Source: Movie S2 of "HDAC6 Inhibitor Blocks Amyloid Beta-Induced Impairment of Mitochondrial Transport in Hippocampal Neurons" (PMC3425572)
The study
The authors grow hippocampal neurons from E18 rat embryos in microfluidic chambers that separate cell bodies from axons, and film mitochondria in axons lying in the microgrooves. They test what amyloid beta (Aβ, 2 µM, 24 h) and Tubastatin A (TBA, 5 µM, 3 h), alone or together, do to mitochondrial movement and length. TBA inhibits HDAC6, an enzyme that removes acetyl groups from α-tubulin.

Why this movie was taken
It is the TBA-only condition, without Aβ, in a set of four (control, TBA, Aβ, Aβ plus TBA). Neurons were transfected at 7 days in culture with pDsRed2-Mito, a red fluorescent protein targeted to mitochondria. Single panel: red is mitochondria, and the axon itself is not labelled. Live imaging, one image about every 1 s for about 2 min; clock printed in the frame. Scale bar 10 µm. Which side faces the cell body is not marked in the frames.

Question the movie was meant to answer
How do mitochondria behave in the axon of a TBA-treated neuron, including whether they move, in which direction and how fast?

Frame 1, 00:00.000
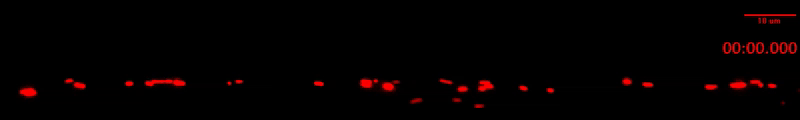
This axon lies in a microgroove and is unlabelled, so we see only its mitochondria, marked by DsRed2 imported into the matrix; their single-file row traces its course. Axonal mitochondria supply ATP and buffer calcium far from the cell body. From other work, kinesin-1, coupled through Miro and TRAK adaptors, carries them outward along microtubules whose plus ends point away from the soma, and dynein brings them back. Many sit parked at any moment, held by anchors such as syntaphilin or by local calcium. Tubastatin A blocks HDAC6, which should leave α-tubulin more acetylated. In cells that state goes with more kinesin-1 binding and faster transport, yet acetylation alone did not change kinesin-1 velocity or run length in vitro (PMC3411631). HDAC6 also has other substrates, Miro1 among them, so any effect need not come through tubulin alone. The movie asks how many mitochondria move, which way and how fast.

At the start, some two dozen mitochondria are spread unevenly along roughly 150 µm, as clusters separated by bare stretches of up to about 14 µm. Most are short rods of 1–3 µm; one longer stretch of 7–8 µm could be a single organelle or several touching end to end. A few dimmer ones lie off the main row, probably in a neighbouring axon or branch. One frame cannot separate parked from moving mitochondria, and without a marked soma side, direction cannot yet be called anterograde or retrograde.

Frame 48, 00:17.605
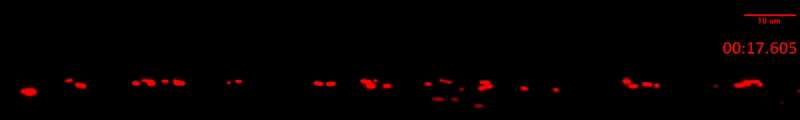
Motors are now hauling a minority of mitochondria in bursts while most stay anchored, and every long run in the main row heads left. Near mid-field, one mitochondrion pulls out of an overlapping cluster after about 6 s, covers 6–7 µm, then slows beside a parked neighbour. Another nearby runs about as far and stalls. Toward the right end, two apparently leave in succession; matching them between frames gives bursts of roughly 1.5–2 µm/s, within the range reported for fast axonal transport. By about 16 s the first of them emerges on the far side of a parked mitochondrion, which keeps its place, so a parked organelle need not block the way.

Microtubules in an axon share one polarity, so this shared direction suggests one motor class dominates these runs, kinesin or dynein being undecidable here. Below the row, a dim mitochondrion jumps about 4 µm rightward, so transport is not exclusively leftward. Small dots remain where two travellers departed, from fission or previously hidden neighbours. The 7–8 µm stretch has opened gaps, favouring touching organelles, though division is possible. Without the control, none of this can be credited to TBA.

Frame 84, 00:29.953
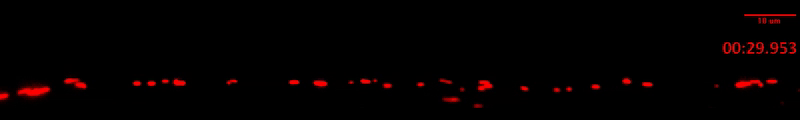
Leftward hauling continues, but now at least one bright mitochondrion runs the other way. It enters at the left end, advances at about 1.4 µm/s, meets the large parked mitochondrion, and by 30 s that pair stretches about 6 µm rightward as another enters behind it. Overlap during passing explains this better than growth, though brief fusion cannot be excluded. If it shares this axon, both kinesin and dynein are active here.

Leftward runs still dominate. One mitochondrion leaves a left-hand cluster and glides about 14 µm at 1–2 µm/s to overlap a parked pair. Toward the right, one stops after about 7 µm; a smaller one seemingly overtakes it and slows after about 17 µm, suggesting that parked organelles do not block the track. Near mid-field, one leaves a parked site as another arrives, though identities could be swapped during overlap. Another enters from the right edge. Most of the rest stay anchored, so motor engagement or release from anchors, rather than track availability, probably determines which move.

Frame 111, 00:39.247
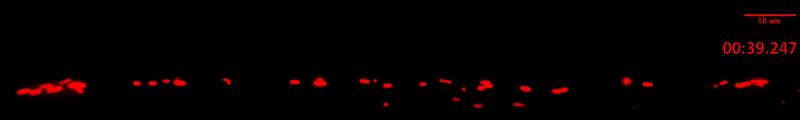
Both transport directions now appear side by side at the left end, so kinesin and dynein are probably both active in this axon, unless two axons overlap there. The two rightward mitochondria pass the large parked one, which keeps its place, favouring passing over growth or lasting fusion. The first stops against the parked pair by about 36 s. The second covers roughly 10 µm at 1.1 µm/s and ends just short of it. Between them, a slender mitochondrion slips leftward from that pair past the first, suggesting parallel microtubule tracks.

Elsewhere the main row still runs leftward in short hops that end at parked organelles. A small mitochondrion near mid-field covers 4–5 µm before stalling beside one, and farther left a slender one slides over a small stationary dot. Farther right, one departs as another arrives from about 6 µm away, perhaps because local calcium or anchoring makes these sites favoured stops. Below the row, a dim mitochondrion travels about 13 µm rightward at 1.4 µm/s, crossing two stationary dim neighbours that both keep their places, again passing without dragging them. Most others stay anchored.

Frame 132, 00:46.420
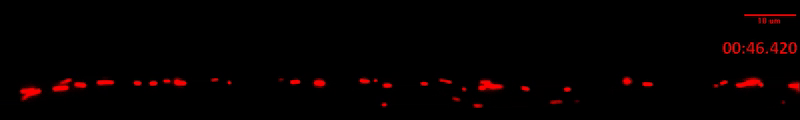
Stalled mitochondria re-engage motors and move past parked ones. At the left end, a roughly 3 µm mitochondrion emerges rightward over about 3 s, breaks clear at about 1 µm/s and leaves a 2 µm neighbour in place. It is probably the earlier arrival after a pause, though identities may have swapped during overlap. Meanwhile the slender leftward one slides on over the large parked one.

Leftward runs continue as a relay right of mid-field. One mitochondrion leaves a stop at about 1.4 µm/s and joins the next cluster; a second creeps up to that stop, then a mitochondrion, probably the same one, runs on to the cluster. Farther left, a dim one passes two parked neighbours in turn without displacing either, supporting parallel tracks or spare track surface. The slender mitochondrion that had slid over the small dot now leaves it behind, drifting left at roughly 0.4 µm/s. The two were already separate at the start, so this is passing rather than fission.

Below the row, one mitochondrion travels about 7 µm rightward and stalls as a smaller one approaches leftward at about 1.5 µm/s, so both directions occur there too. Most others remain anchored.

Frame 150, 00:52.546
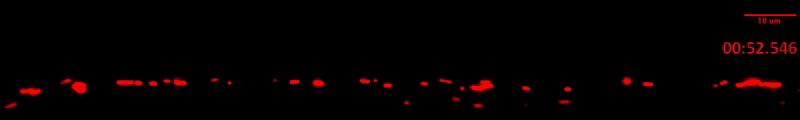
Moving mitochondria keep passing others in the same process, and encounters do not force a reversal. Below the row, the small leftward one reaches the stalled rightward mitochondrion, emerges beyond it and covers about 10 µm in all at 1.6 µm/s; the stalled one then resumes rightward. Another there runs 4 µm rightward, peaking near 2 µm/s, and stops in a bare stretch, so motors can detach or be inhibited without a visible mitochondrial obstacle.

At the left end, the 3 µm rightward mitochondrion idles for about 3 s, then advances at 0.9 µm/s to a parked neighbour. A second slows as it overlaps the 2 µm parked one; fusion cannot be judged. A leftward one leaves the large parked mitochondrion on a path angled off the row, supporting a branch or crossing axon there.

Near mid-field, a leftward arrival merges with a cluster, and about 3 s later a body protrudes on its far side. At the right end, a 3 µm mitochondrion covers 5 µm leftward, pausing briefly, and meets the parked group. Most others stay anchored.

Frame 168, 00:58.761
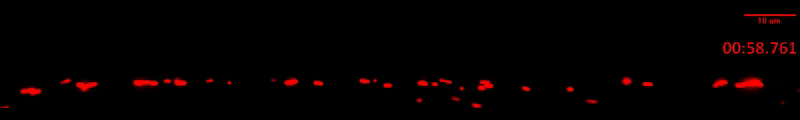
Encounters still do not block transport: near mid-field, the body protruding from the cluster breaks free leftward and passes a small stationary dot and a slender mitochondrion, both of which keep their places. By about 57 s it has become two bodies. The leader runs at roughly 2 µm/s to a parked mitochondrion, while the follower trails at about 1.3 µm/s. Two mitochondria that had been touching could simply have separated, though fission in transit is possible.

The leftward relay continues elsewhere, with one leaving a parked partner for the next, and another leaving the right-hand cluster for the pair ahead. At the left end, the 3 µm rightward mitochondrion slows to about 0.5 µm/s as it slides over its parked neighbour, perhaps from crowding. Behind it, a body starts to emerge rightward from the 2 µm parked mitochondrion, probably the second arrival after 6–8 s of nearly full overlap.

Below the row, the small leftward mitochondrion covers 9 µm at 1.5 µm/s to reach a parked one. The rightward one pauses about 2 s in a bare stretch, then resumes the same way, suggesting its motors re-engaged without switching direction.

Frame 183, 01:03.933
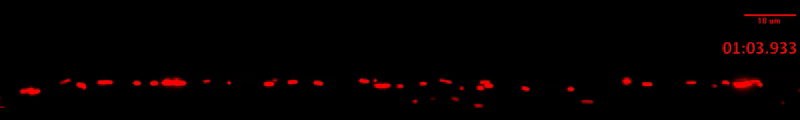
Transport remains bidirectional, and this interval gives clear evidence that moving mitochondria pass parked ones without dragging them. At the left end, the 3 µm rightward mitochondrion speeds up from about 0.5 to 1 µm/s and uncovers first one short parked mitochondrion, then another, before overlapping the next group. That favours passing over lasting fusion, although brief content exchange would be invisible with one matrix label. The second rightward one, also about 3 µm long, clears the 2 µm parked mitochondrion at roughly 0.6 µm/s and leaves it in place, so their long overlap was not lasting fusion.

Near mid-field, the leftward leader leaves its parked neighbour in place, runs at about 2.4 µm/s and overlaps the next one; the follower trails at 1.2–1.8 µm/s. Their widening gap suggests separate motor teams. Farther left, another slips past its parked neighbour and slows. At the right end, one mitochondrion runs leftward at about 1 µm/s past two small ones that were already parked there, so passing fits better than fission, though identities may have swapped. Below the row, a dim one passes a near-stationary neighbour leftward at about 1.6 µm/s, while another small one stalls.

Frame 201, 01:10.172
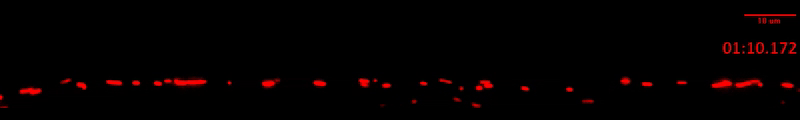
Motors keep releasing and restarting along the same direction, and the two leftward partners near mid-field show it best. The leader runs about 9 µm at 1.7–2.5 µm/s before slowing on a parked mitochondrion. The follower instead pauses 2–3 s over the parked mitochondrion the leader had just left, then resumes at 1.4–1.9 µm/s, leaving it in place. They share a route but differ in timing, which supports independent motor control.

Below the row, a dim one crosses a stationary neighbour without a clear halt and keeps going leftward, averaging about 1.5 µm/s, so an encounter need not even slow a small mitochondrion much.

At the left end, the rightward mitochondrion creeps through the parked group, uncovering a small body behind it, while the next rightward one slows to about 0.3 µm/s. The front of the first reaches a slender neighbour lying just beyond the group, so the resulting 6 µm stretch is probably overlap, though fusion is possible.

At the right, a body separates leftward from the cluster as another enters at about 1.4 µm/s.

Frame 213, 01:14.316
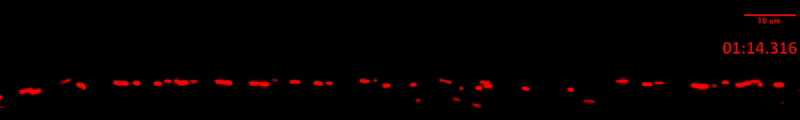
The rightward mitochondrion at the left end clears the parked group at 1–1.5 µm/s, and the 6 µm stretch divides again, so transient overlap explains it better than lasting fusion. The slender neighbour it had covered reappears behind it and runs leftward to the group at about 1.5 µm/s. Since a slender body was already lying there, fission of the runner is less likely. The next rightward one still creeps at about 0.3 µm/s.

Left of mid-field, one of two overlapping mitochondria pulls off leftward at only about 0.7 µm/s. Near mid-field, the leader frees itself from its parked neighbour and quickens to about 1.5 µm/s, while the follower leaves another and covers about 7 µm in uneven steps toward the site the leader has vacated, further evidence of independent motor control. Behind them, a small, previously still one starts leftward, probably by release from an anchor or motor activation. On the right, a small one that had paused in a bare stretch moves on by 4–5 µm, and a 3.5 µm mitochondrion runs leftward at 0.7–1.4 µm/s, leaving in place two small ones that were parked there before.

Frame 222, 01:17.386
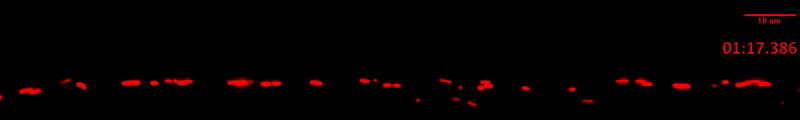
Opposing traffic now meets head-on left of mid-field, strengthening the case that kinesin and dynein work in the same axon. The rightward runner, at 0.8–1 µm/s, overlaps the slow leftward mitochondrion that has just pulled off its parked partner, without either visibly reversing first; whether they pass, stop or fuse is unresolved. Coming up behind, the leader covers about 2 µm, pauses roughly 1 s in a bare stretch, then restarts leftward at about 1.3 µm/s, probably reflecting brief motor detachment or inhibition. A dim mitochondrion that had long sat beside the parked one also sets off leftward, at up to about 2 µm/s.

At the left end, the rightward creeper accelerates from about 0.2 to 1 µm/s as it slides onto a parked neighbour, so overlap need not slow a mitochondrion.

Toward the right, a small leftward one crosses its parked partner at about 1.2 µm/s and emerges beyond it. The 3.5 µm mitochondrion keeps running leftward at 1–1.4 µm/s while the two small bodies behind it stay put, as expected if they are anchored. The newly released small one near mid-field quickens to about 1.2 µm/s. Most others remain anchored.

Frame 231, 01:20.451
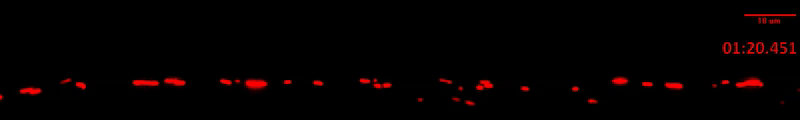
Head-on traffic resolves without either side reversing: left of mid-field, the rightward runner emerges from the overlap and reaches the parked mitochondrion ahead, while the slow leftward one clears the other side at 0.5–1 µm/s. This favours passing over lasting fusion and suggests opposing motors work within reach of each other. The leader slides onto the same parked neighbour from the right. A small dim body trailing the slow one is probably the dim mitochondrion that set off a few seconds earlier from beside the parked one, rather than a fragment.

Two more leftward mitochondria pass parked ones without dragging them, the follower at about 1.6 µm/s and the small released one nearer mid-field at about 1.2 µm/s. Toward the right, one leaves its parked partner and hops about 3.5 µm to overlap the next.

Not every slowdown needs an obstacle: the 3.5 µm leftward mitochondrion decelerates from about 0.8 to 0.2 µm/s in a bare stretch, probably as motors disengage or an anchor catches. At the left end, the rightward creeper holds 0.7–0.9 µm/s, then slows on touching a parked neighbour.

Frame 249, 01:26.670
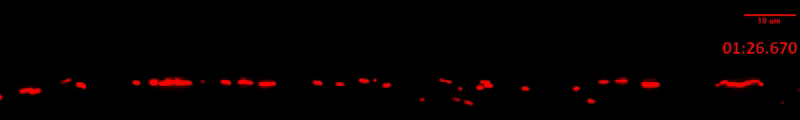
Motors restart after short pauses, so the slowdown of the 3.5 µm mitochondrion noted in the bare stretch was not lasting anchorage: it picks up to about 1 µm/s and slides onto its parked neighbour. There it slows to about 0.3 µm/s as the two come to lie almost fully over each other, either docking or beginning to pass.

Near mid-field, the small released mitochondrion accelerates from about 0.4 to 1.8 µm/s, passing a slender parked one that stays put, perhaps as more motors engage. Farther left, the slow leftward one that met the runner moves at about 1 µm/s into a parked group, trailed by the small dim body, which plainly travels independently. A body, probably the leader, emerges leftward from the overlap around the stalled runner, sprints briefly at about 2 µm/s and halts at a small stationary dot, while another comes to rest about 3 µm behind it.

The rightward creeper uncovers a short parked mitochondrion and enters the same group from the opposite side. The resulting 8 µm stretch is best read as crowding; fusion is unproven. Below the row, little moves.

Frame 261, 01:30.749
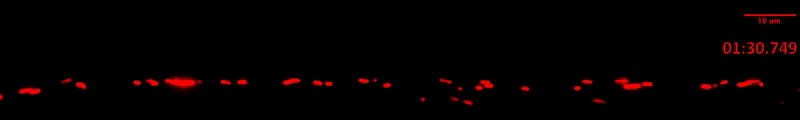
A pause in this axon is often not anchorage: left of mid-field, a 3.3 µm mitochondrion that had sat over the parked site moves off rightward, speeding from about 0.7 to 1.3 µm/s in a bare stretch and leaving nothing behind. It was probably the rightward runner, stalled. It continues the way it came, consistent with the same motor set re-engaging.

Leftward traffic is equally active behind it. The probable leader restarts from the dot, peaks near 2 µm/s and merges into the left-hand group. That group has released a short body on its left side, supporting crowding over fusion. The small released mitochondrion near mid-field instead stops against a parked neighbour.

Toward the right, the 3.5 µm mitochondrion was passing, not docking: it slides on at 0.5–1 µm/s, uncovers its neighbour in place and overlaps a slender one ahead. Behind it, another works free of the right-hand group slowly, then jumps leftward at about 2 µm/s. Below the row, a long-still mitochondrion shifts nearly 2 µm rightward in the last second, perhaps a new run.

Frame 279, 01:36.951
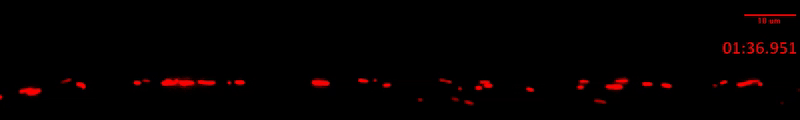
The axon's transport now resolves into adjacent lanes: toward the right, the 3.5 µm mitochondrion slides about 3.4 µm leftward at roughly 0.5 µm/s beside the slender parked one, which stays put. The two remain visibly side by side, direct support for passing on parallel tracks rather than docking or fusion. Behind it, another leaves a small body in place and accelerates from about 0.4 to 2 µm/s over 7–8 µm, perhaps as more motors engage.

Left of mid-field, the rightward runner slows to 0.5 µm/s, then moves at 1.1 µm/s onto two short parked mitochondria. The merged body is only about 3.3 µm, the runner's own length, so overlap is simpler than fusion.

The left-hand group takes in a leftward arrival and frees a 3.3 µm body rightward at 1.1–1.4 µm/s, probably the former creeper. The short body on the group's left rejoins it. At the left end, a new rightward one overlaps the large parked mitochondrion. Below the row, the possible new run did not continue.

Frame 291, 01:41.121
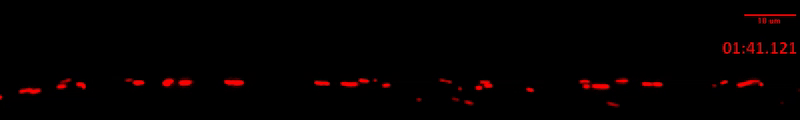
Passing is now visible in both directions, so the merged bodies of a few seconds ago were brief overlaps. Left of mid-field, the rightward runner slides off the parked material at 1.0–1.4 µm/s, leaving a roughly 3 µm body in place, and reaches the next mitochondrion. At the left end, another clears the large parked one at 1.2–1.5 µm/s.

The left-hand group sheds a 2 µm mitochondrion leftward, which jumps at about 2 µm/s onto a small parked one and stops, as a dim neighbour slips out ahead of it. The probable former creeper meanwhile travels rightward at 0.9–1.7 µm/s onto its next neighbour.

Toward the right, the 3.5 µm mitochondrion clears the slender one, then slows from about 1.2 to 0.3 µm/s beside a small one. The one behind, recently at 2 µm/s, creeps at about 0.4 µm/s onto a parked neighbour, perhaps from fewer engaged motors or tethering. Below the row, one still mitochondrion starts rightward, reaching about 1.8 µm/s, probably by motor activation or anchor release.

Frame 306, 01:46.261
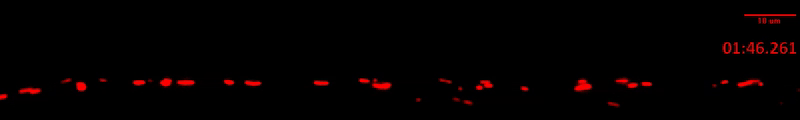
Passing again explains most encounters, now in plainly separate lanes: near mid-field, the 3.3 µm rightward runner slides 6 µm at 0.9–1.5 µm/s beneath a parked mitochondrion and a small dot, both of which keep their places, then overlaps the next one. Toward the right, the former creeper crosses its parked neighbour at about 1 µm/s and emerges on the leftward side, so its slow spell was temporary rather than lasting anchorage.

Slowing still varies. The 3.5 µm mitochondrion decelerates from 1.3 to below 0.5 µm/s over a small parked one, while a dim leftward one slows from 1.5 to 0.5 µm/s in a bare stretch, probably as motors disengage.

In the left half, the overlapped pair separates, one body moving rightward at about 0.7 µm/s. A small body leaves the neighbouring group leftward at 1.5 µm/s. Near the left end, the rightward arrival stops fully over a parked mitochondrion; docking, a pause or fusion remain possible. Below the row, the new rightward run has stopped.

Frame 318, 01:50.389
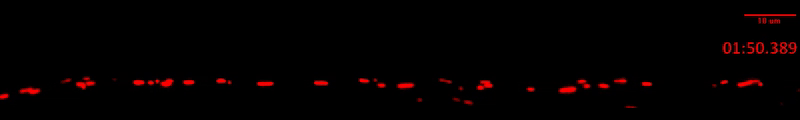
Pauses keep proving reversible. Near the left end, the rightward arrival that stopped over a parked mitochondrion creeps out at about 0.3–0.7 µm/s, so that stop was neither lasting docking nor fusion. The dim leftward one that had slowed nearby holds 0.6–0.9 µm/s and reaches the same site. Below the row, the stopped runner restarts rightward, quickening to about 1.3 µm/s.

Near mid-field, the rightward runner accelerates from about 0.7 to 1.5 µm/s and uncovers the 1.4 µm parked mitochondrion it had overlapped, now about 1 µm farther left, so it was not carried along. Toward the right, the 3.5 µm mitochondrion uncovers the small parked one at about 1 µm/s. Behind it, the one that had been creeping speeds from 0.5 to 2 µm/s past a slender one, perhaps engaging more motors.

In the left half, a dim body apparently passes a parked mitochondrion leftward at nearly 2 µm/s. The neighbouring 3.3 µm body was evidently two touching or overlapping mitochondria: one slides left onto the next group, leaving a 2 µm one in place.

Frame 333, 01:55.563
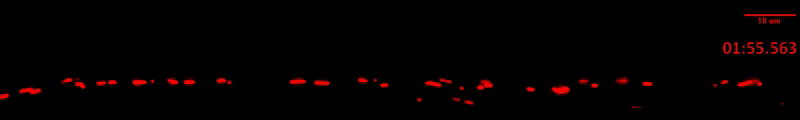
Long, steady rightward runs now coexist with leftward ones. Left of mid-field, a 3 µm mitochondrion crosses a bare stretch for over 6 µm at a steady 1.0–1.4 µm/s until it abuts a parked one, the smoothest run lately and consistent with a continuously engaged motor team. Near mid-field, the other rightward runner slows to about 0.7 µm/s and recovers to 1.4 µm/s in open axon, with no visible mitochondrial obstacle.

Toward the left end, a dim mitochondrion travels about 7 µm leftward at roughly 1.4 µm/s, passing above a rightward one that keeps creeping at about 0.4 µm/s, more support for separate tracks. A body emerges from a parked neighbour, runs leftward at nearly 2 µm/s, then stops just short of that creeper, while another slides onto the site it left.

Toward the right, the 3.5 µm mitochondrion stalls, and the former creeper catches up and overlaps it almost fully; passing, docking or fusion remain open. The small one it passed ends about 1.3 µm rightward, perhaps nudged or briefly motile.

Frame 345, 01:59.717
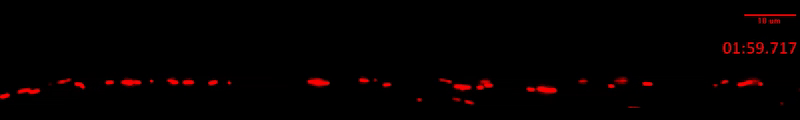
Motor-driven runs persist close to the end of the roughly 2 min recording. Near mid-field, the 3.3 µm mitochondrion travels about 5.6 µm rightward at a steady 1.3 µm/s beneath the slender parked one, which stays in place beside it, then covers a small dot. Left of mid-field, the other rightward runner slows from about 1.4 to 0.4 µm/s as it overlaps its parked neighbour, then quickens to about 1 µm/s.

Toward the right, the overlapped pair restarts leftward, spreading to 4.6 µm before shortening again and leaving nothing behind, so the stall was temporary and both are motile; fusion remains undecided. The small one they passed continues 3 µm rightward at 0.6–1.2 µm/s, so motors rather than a nudge probably moved it.

In the left half, the creeper apparently crosses the short mitochondrion ahead and joins the next group, while another slowly accelerates leftward off a dot. Transport is clearly bidirectional and stop-and-go, but crediting TBA needs the control.

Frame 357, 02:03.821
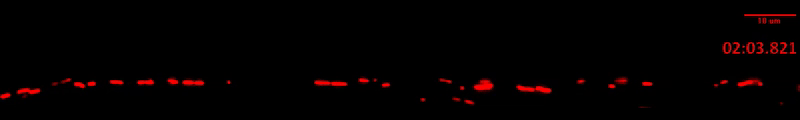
The overlap left of mid-field resolves as passing: the rightward runner emerges at about 1.3 µm/s beyond its 3 µm parked neighbour, which keeps its place. Toward the right, the pair whose fusion was undecided also separates. A roughly 3.5 µm body advances leftward over a small parked one, reaching about 1.5 µm/s, and leaves a 2.9 µm partner behind, so lasting fusion is unlikely.

In the left half, a compact group opens in both directions almost together, one mitochondrion heading left and another right, each at about 1 µm/s. Opposing motors probably carry separate organelles that had overlapped, though fission is possible. Ahead of and behind them, two leftward ones accelerate to 1.1–1.3 µm/s, then slow as each nears a parked neighbour.

Near mid-field, the 3.3 µm runner peaks at about 1.6 µm/s and uncovers a stationary dot, probably the one it had covered, then slows to 0.4 µm/s over the next group. Most others stay anchored.

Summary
Mitochondria in this axon move in motor-driven bursts between pauses. From other work, kinesin-1 carries them outward and dynein returns them along microtubules of shared polarity, while anchors such as syntaphilin hold others in place. At any instant most stayed put. However, several that looked parked later ran, so more were motile over two minutes than in any one interval.

Until about 18 s, long runs in the main row went leftward, and by about 16 s one traveller had already passed a parked mitochondrion. Rightward mitochondria entered at the left end from about 20 s, and both directions were clear there by 39 s. From then on, passing was the usual outcome of an encounter. Opposing travellers met at 01:17 and separated by 01:20 without reversing. Side-by-side passing was visible by 01:37. Rightward runners reached mid-field and continued to 02:04, while leftward traffic persisted. A slender mitochondrion near mid-field kept its place throughout. Most merged bodies later separated, and several apparent fragments were organelles already parked there, favouring overlap over fusion and fission, although brief events could be missed.

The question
This movie answers the question partly. Mitochondria in this TBA-treated axon clearly move in both directions, in stop-and-go fashion. Leftward runs dominate early (0–30 s) and rightward runs become prominent later (01:10–02:04). Runs are typically about 1–2 µm/s, with peaks near 2.4 µm/s (around 01:02) and creeping at 0.2–0.5 µm/s. The longest is a small dim mitochondrion below the row, probably one organelle throughout, which covers about 80 µm leftward at about 1.5 µm/s between 00:18 and 01:12. Overlap may have swapped some identities. Anterograde and retrograde cannot be assigned because the soma side is unmarked.

The companion control movie also shows bidirectional, stop-and-go transport with passing, and runs from about 0.5 to 2 µm/s, so none of these behaviours is unique to TBA. On average about 40% of mitochondrial area lies at places occupied less than half the time here, against about 30% in the control, 20% with Aβ and 35% with Aβ plus TBA. That fits busier transport with TBA, but one axon per condition cannot show that TBA changed motility, speed or length.

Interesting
First, mitochondria pass parked or opposing ones, sometimes side by side, without dragging them. This suggests parallel microtubule tracks. I am confident of the passing, less so that every lane lies in one axon. An axon fill and super-resolution tubulin imaging would test it.

Second, after pauses, many mitochondria resume in the same direction, as around 01:10 and 01:31. Adaptors may keep one motor class selected through a pause; in vitro, TRAK carried by dynein excludes kinesin-1, avoiding a tug-of-war (PMC10011603). I am moderately sure. Tracking reversal frequency, with TRAK1 or TRAK2 knockdown, would test it. HDAC6-resistant Miro1 mutants would separate Miro1 from tubulin effects, which matters because acetylation alone did not alter kinesin-1 motility in vitro (PMC3411631).

Third, many runs slow or stop at parked mitochondria, though others stop in bare stretches. Such sites could be synapses or calcium hotspots that favour docking; chance encounters or crowding could also explain them. I am unsure. Comparing stops with randomised positions, and imaging syntaphilin, a presynaptic marker and calcium, would discriminate.

